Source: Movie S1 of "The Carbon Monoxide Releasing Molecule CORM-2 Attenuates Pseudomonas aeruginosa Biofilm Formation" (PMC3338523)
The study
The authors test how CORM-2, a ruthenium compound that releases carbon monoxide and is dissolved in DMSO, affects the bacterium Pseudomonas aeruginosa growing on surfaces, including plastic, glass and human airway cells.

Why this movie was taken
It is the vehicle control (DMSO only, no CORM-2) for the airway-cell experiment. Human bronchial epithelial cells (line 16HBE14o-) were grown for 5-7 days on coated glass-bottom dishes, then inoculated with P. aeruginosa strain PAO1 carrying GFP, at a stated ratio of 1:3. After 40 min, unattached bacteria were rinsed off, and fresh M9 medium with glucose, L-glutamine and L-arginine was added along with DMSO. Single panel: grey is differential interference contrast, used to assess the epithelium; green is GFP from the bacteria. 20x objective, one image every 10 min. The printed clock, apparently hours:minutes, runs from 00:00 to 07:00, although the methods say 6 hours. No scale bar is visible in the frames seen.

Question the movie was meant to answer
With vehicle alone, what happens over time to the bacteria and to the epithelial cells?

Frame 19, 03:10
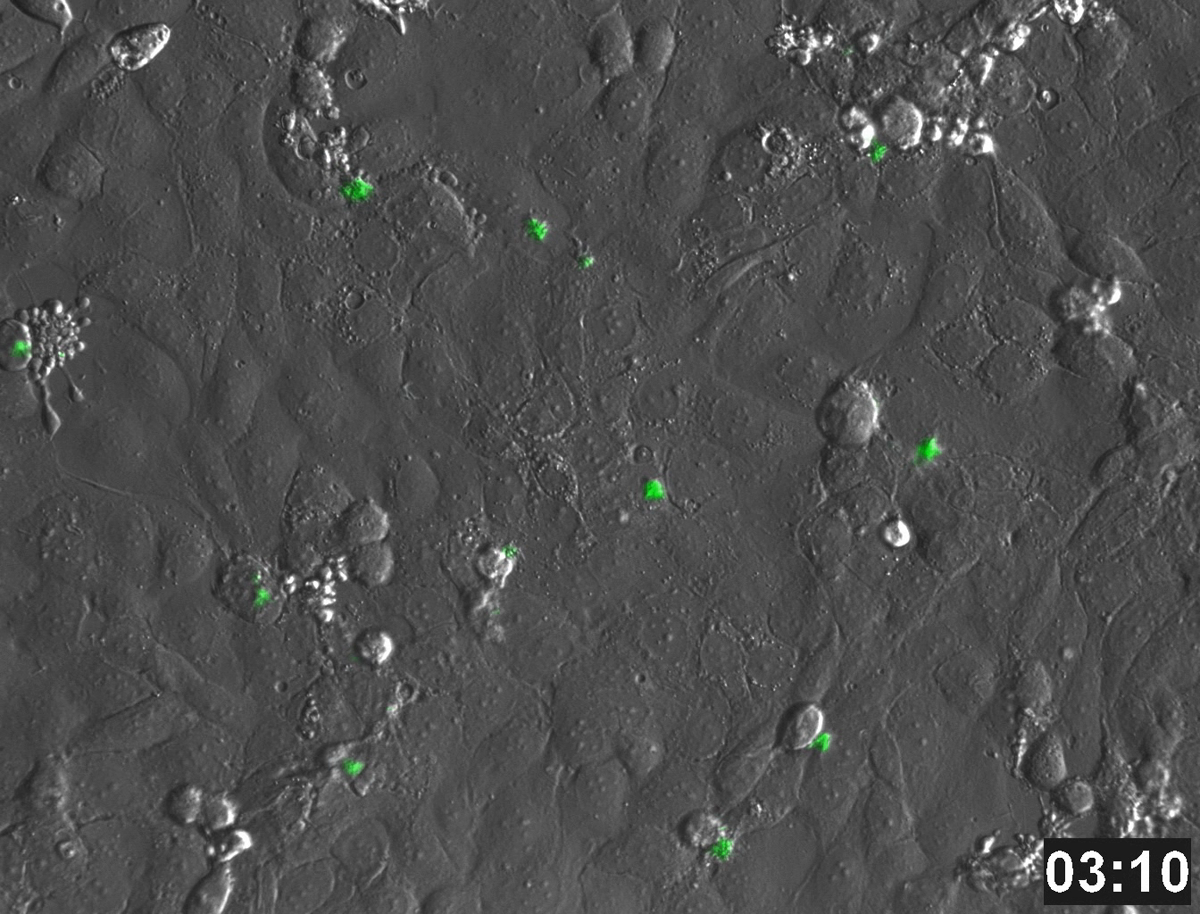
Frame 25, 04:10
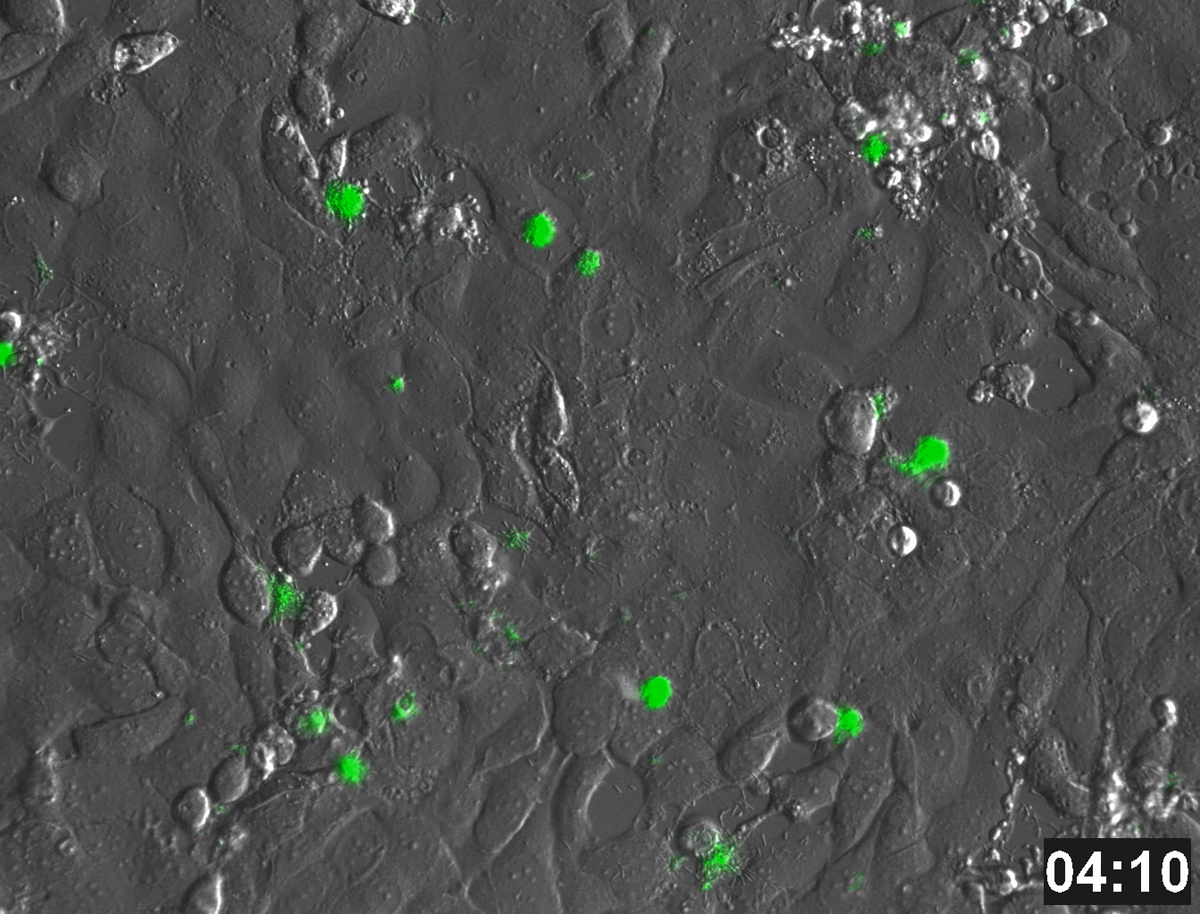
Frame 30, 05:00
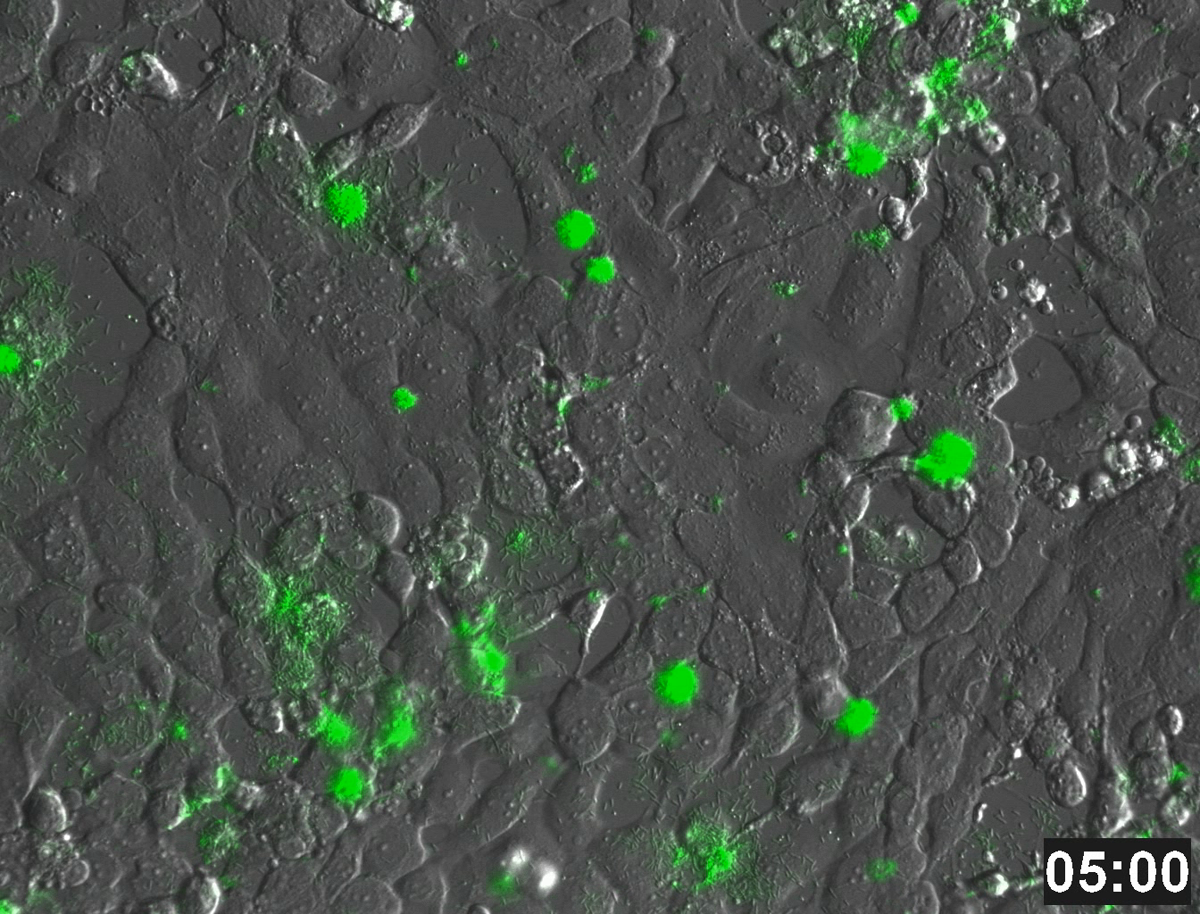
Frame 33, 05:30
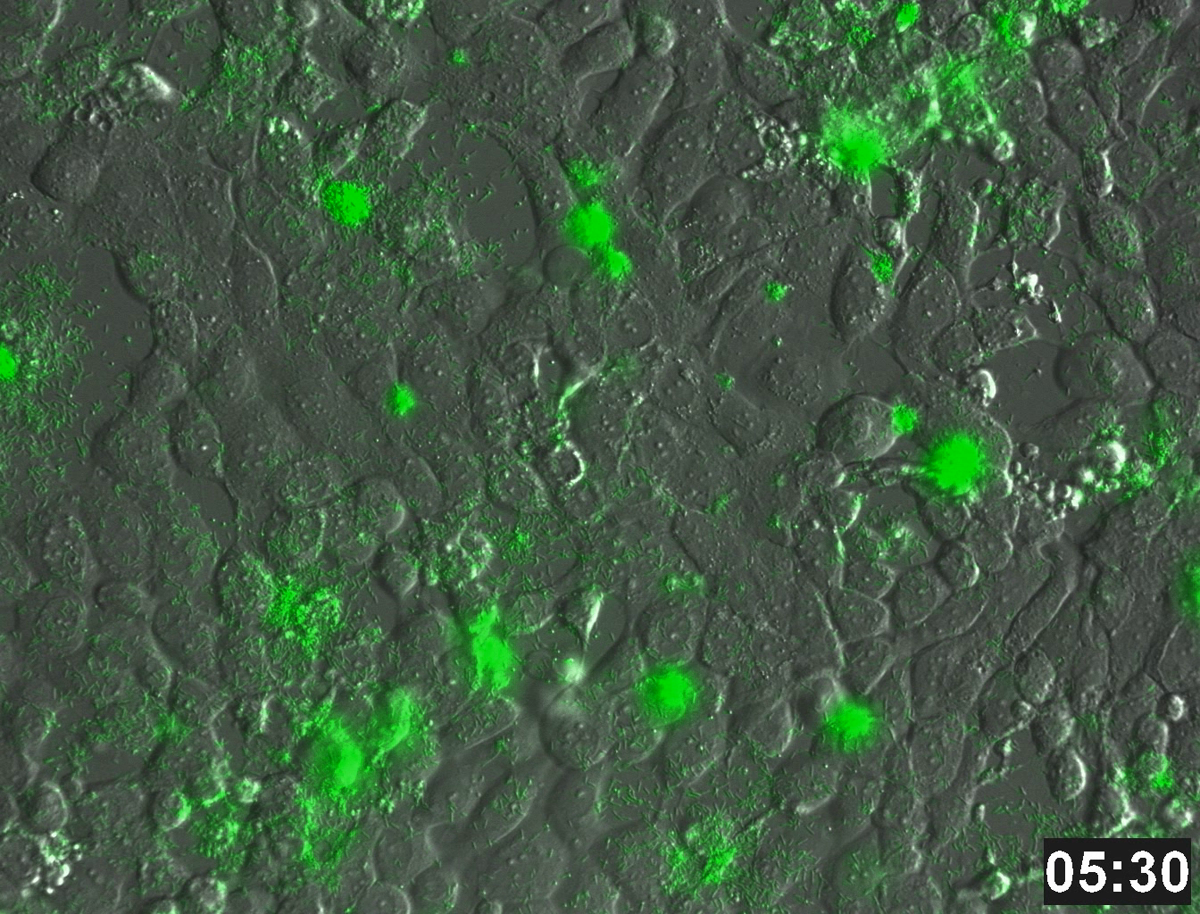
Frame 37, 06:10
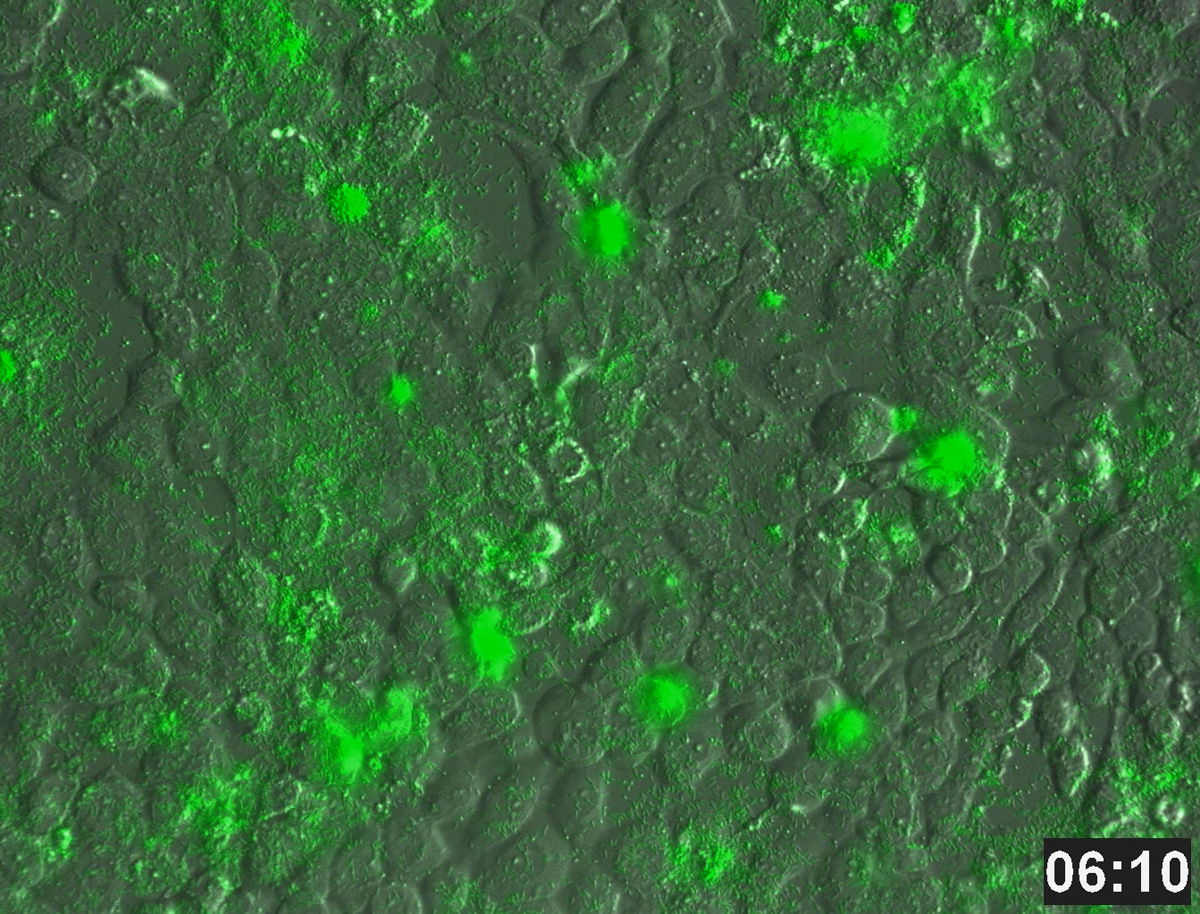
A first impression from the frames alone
Contracting host cells may carry two separate PAO1 colonies together until they fuse. Seen: the left colony of the pair shifts toward the right from about 04:30 to 05:10. Its right neighbour shifts clearly less, so the gap narrows, and by 05:40 one mass replaces the two. A small GFP focus on flat cells to their right hardly moves over the same interval, so stage drift does not explain the shift. Host cells around the pair contract and gain sharp borders at the same time. Inference: the colonies adhere firmly to host surfaces, and retraction concentrates them, so fusion is not only outward growth. Host injury would then shape biofilm architecture mechanically. Growth also narrows the gap and contributes to the final contact.

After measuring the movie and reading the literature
Shrinking airway cells may drag bacterial clumps together
In one movie most bacterial clumps shifted the same way as the airway cells around them, and in one clear pair this went with the clumps meeting, but the clumps moved further than the cells and merged only after the cells had stopped.

Infected airway cells pull back and round up in this movie, and two compact PAO1 colonies near the top centre meet at the same time. What the first reader saw is there. Between 04:20 and 05:30 the left colony moves 48.6 px rightwards and the right one 23.6 px, so their separation falls from 59 to 43 px. The left colony had been stationary for over an hour. Stage drift is at most 1 px per step.

The causal claim lacks its key tests. Nothing blocks cell contraction, the cell surface under a colony is hidden, and no uninfected movie is supplied. Two measurements also go against simple carriage. The left colony travels about 20 px further than any host texture measured beside it. And the last step, from two lobes with a neck to one mass, occurs at 05:30-05:40 without gain in area while the host moves 0-1 px. Contraction did not directly make that fusion; cohesion between the colonies, or one tipping over, are untested possibilities.

What supports a contribution from the host is co-movement. A gap opens on the left and the cell edge withdraws rightwards together with the colony. Material on the left advances about 28 px while material on the right stays nearly still. Over frames 26-30, 13 of 17 tracked colonies moved in the same general direction as the cells around them, and the relation holds for the 15 colonies outside this pair (r = 0.71 and 0.67). Yet 4 of 17 moved against the host and 11 of the 13 co-directed colonies outran it. Slip, rolling, or bacteria pulling on the cells could account for that. One colony elsewhere seems to have relocated about 219 px over still cells.

Co-movement does not usually bring neighbours together. Of seven neighbouring pairs, three approached, two kept their distance and two separated. One pair was carried along and stayed apart. The pair described is the only clean case of approach followed by fusion; growth supplies about a third of its gap closure at first and nearly half by contact. The CORM-2 movie has too few colonies to test it.

The paper's text does not discuss this, although Figure 4B-D shows the pair before and after. The nearest known result is P. aeruginosa aggregates riding on contracting mucus and fusing (PMC10393179). What is left as new is the epithelial cell layer as the moving substrate, in one event, with the source of force unknown.

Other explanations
A. Growth alone. Against: the left centroid moves 48.6 px, far beyond radius gain. For: about a third to 45% of gap closure. Sole cause about 5%; contributor near certain.
B. Colonies slide, roll or detach. For: overshoot in 11 of 13 co-directed colonies; elsewhere a colony leaves about (663,477) in frame 20 and a similar one appears at about (658,696) in frame 21, about 219 px away over unmoving host (identity inferred). Against: motion here is gradual and timed with the rim. Contributor about 50%; sole cause about 12%.
C. Bacteria pull on cells (pili, adhesion), the reverse causal arrow. Co-movement fits either direction and 10-min sampling cannot order them; overshoot fits this too. Against: the rim withdraws from a gap beside debris of a broken cell, and cells round up away from colonies as well. About 20%.
D. Push by a rounded bleb or cell seen at about (570,265) from frame 31. Most motion precedes it. Contributor about 10%.
E. Tilt, parallax, focus or blooming. May explain part of the excess and the frame 30-31 step. Contributor about 20%.
F. Stage drift. Excluded.

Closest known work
Nearest: PMC10393179 (opened by passages). P. aeruginosa contracts airway mucus with type IV pili; aggregates travel with mucus at about 0.5 um/min and fuse, shown in kymographs. Same: colonies ride a contracting host-derived substrate and merge. Differs: mucus, with bacteria supplying the force. Left as new: the moving substrate is the epithelial cell layer itself, in one clean pair, with the source of force unknown.
PMC7556879 (opened by passages): biofilms mechanically delaminate and rupture epithelia; reverse direction, no host-driven merging in passages read.
PMC4223071 (opened by passages): aggregates on MDCK cells grow by fast recruitment; no carriage by host contraction in passages read.
PMC8481357 (abstract only): self-propelled Flavobacterium microcolonies merge; supports the independent-motion rival.
PMC9257086 (abstract only): mechanical extrusion of intracellularly infected cells; different setting.

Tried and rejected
Went against the reading: 4 of 17 colonies moved against surrounding host texture, and 11 of the 13 co-directed ones outran it. In the step-by-step test the correlation is weaker (r = 0.42 and 0.29, 123 repeated steps) and the residual (6.2 px rms) equals colony motion. Of 7 neighbour pairs, 2 kept their distance and 2 separated. One of these, at (883,411) and (928,459), was carried rightwards with contracting surroundings yet stayed two masses to frame 38. One colony relocated over still host. Host motion had ended at final fusion.
Not counted as repeats: the lower-left trio, which merges around frames 31-34 amid cell break-up and heavy growth; two of its three distances shrink and one does not.
Rejected: stage drift; threshold artefact (70, 100, 130 agree through frame 30). Watershed splits after frame 33 are meaningless and were not used.
Could not be run: texture beneath colonies, blocked contraction, uninfected control movie.

